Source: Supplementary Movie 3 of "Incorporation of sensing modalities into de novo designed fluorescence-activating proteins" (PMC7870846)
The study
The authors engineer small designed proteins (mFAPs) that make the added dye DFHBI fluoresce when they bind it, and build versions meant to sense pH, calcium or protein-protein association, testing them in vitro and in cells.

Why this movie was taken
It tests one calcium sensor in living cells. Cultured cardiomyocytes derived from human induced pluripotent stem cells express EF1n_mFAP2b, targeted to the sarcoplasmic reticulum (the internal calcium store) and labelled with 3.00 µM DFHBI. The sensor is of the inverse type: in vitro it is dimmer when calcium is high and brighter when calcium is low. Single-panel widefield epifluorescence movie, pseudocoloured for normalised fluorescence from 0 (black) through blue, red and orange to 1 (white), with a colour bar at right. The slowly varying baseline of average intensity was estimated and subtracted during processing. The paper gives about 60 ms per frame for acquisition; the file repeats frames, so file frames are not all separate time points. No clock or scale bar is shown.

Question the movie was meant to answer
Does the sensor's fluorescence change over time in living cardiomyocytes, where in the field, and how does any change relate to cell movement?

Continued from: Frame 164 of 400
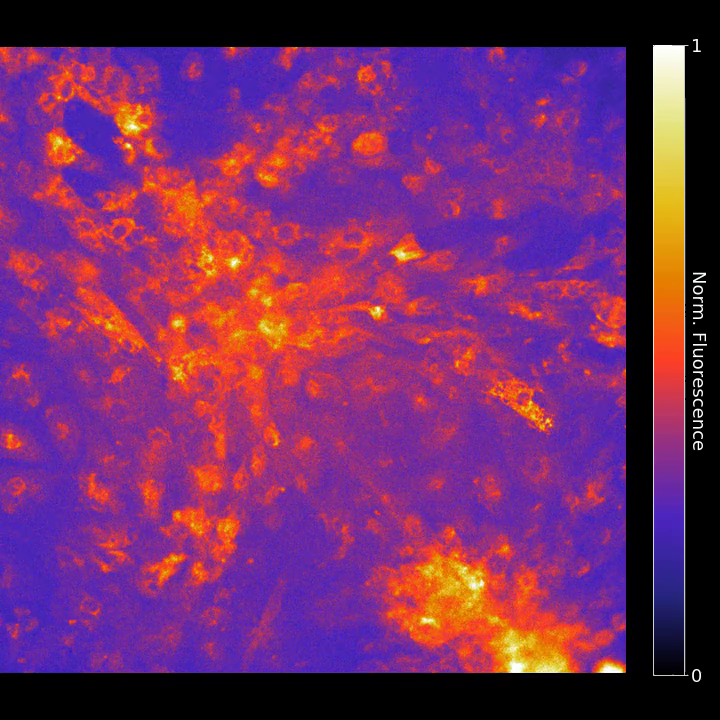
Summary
In cardiomyocytes generally, excitation opens ryanodine receptors, the SR releases calcium, the myofilaments shorten, and SERCA refills the store. EF1n_mFAP2b should brighten as the store empties and dim as it refills, if its affinity suits SR calcium. The frames I followed, 1 to 164, span about 10 s at 60 ms each. The culture gives ten pulses with onsets at frames 5, 14, 23, 31, 39, 48, 61, 79, 120 and 159, each rising in about one to three frames and falling more slowly. Spacing starts at 8 to 9 frames (about 0.5 s), then lengthens to 13, 18, 41 and 39; similar pulses continue at uneven spacing to the end of the file. Peaks are near 50, 62, 81, 123 and 162. Where the image is bright enough to follow, the cells contract during the pulse: those beside the sharp-edged hole move toward the central cluster and then return. Cells and gaps keep one fixed brightness ratio throughout, so a field-wide scaling sets the displayed amplitude. No travelling wave is resolved.

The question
The movie answers partly. Displayed sensor fluorescence clearly changes over time: compare frames 98 to 119 (black) with 81, 123 and 162 (peaks). It cannot say where, because every frame is nearly the same picture multiplied by one value; even the hole stays at about two-thirds of the field average. Its relation to movement is visible: at frames 80, 121 and 160 the signal is already about three-quarters or more of its peak while the cells are still near their relaxed position, and they are innermost at 82, 124 to 125 and 162, then move back. The displacement is small, about a fiftieth of the elongated cell's visible length. Fluorescence rising before shortening argues against movement as its initial cause and fits calcium release, as in other stem-cell-derived cardiomyocytes (PMC5754453). Contraction could still shape later parts of a pulse through focus, and without a calcium-insensitive control the signal cannot be assigned to SR calcium.

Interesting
1. The rhythm slows from about two beats per second to irregular pauses of up to 2.5 s. It could reflect a failing pacemaker, intermittent conduction, or stress from light or dye. The slowing is clear, its cause unknown. Voltage imaging at lower light, with and without DFHBI, would test these. The faint frames 79, 120 and 159 each follow a black frame and begin an upstroke, so they are not evidence of diastolic leak.

2. Several pulses after longer pauses are taller: about 0.36 of scale at 50, 0.51 at 62 and 0.61 at 123, although the one at 162 reaches only 0.44 after a 39-frame interval. Longer refilling could allow a larger release, but the fitted baseline could produce the same trend. Confidence is low. Unprocessed intensities during controlled pacing, before and after ryanodine receptor block, would separate them.

3. Movement mostly converges on the central cluster, from which elongated cells seem to radiate, so tension may align cells there. The isolated elongated cell shifts by less than about 1% of its length with no clear shortening; it may be pulled passively, restrained or not a cardiomyocyte. The convergence is fairly sure, the cell's identity is not. Troponin staining and brightfield motion tracking with a cytosolic calcium dye would help.

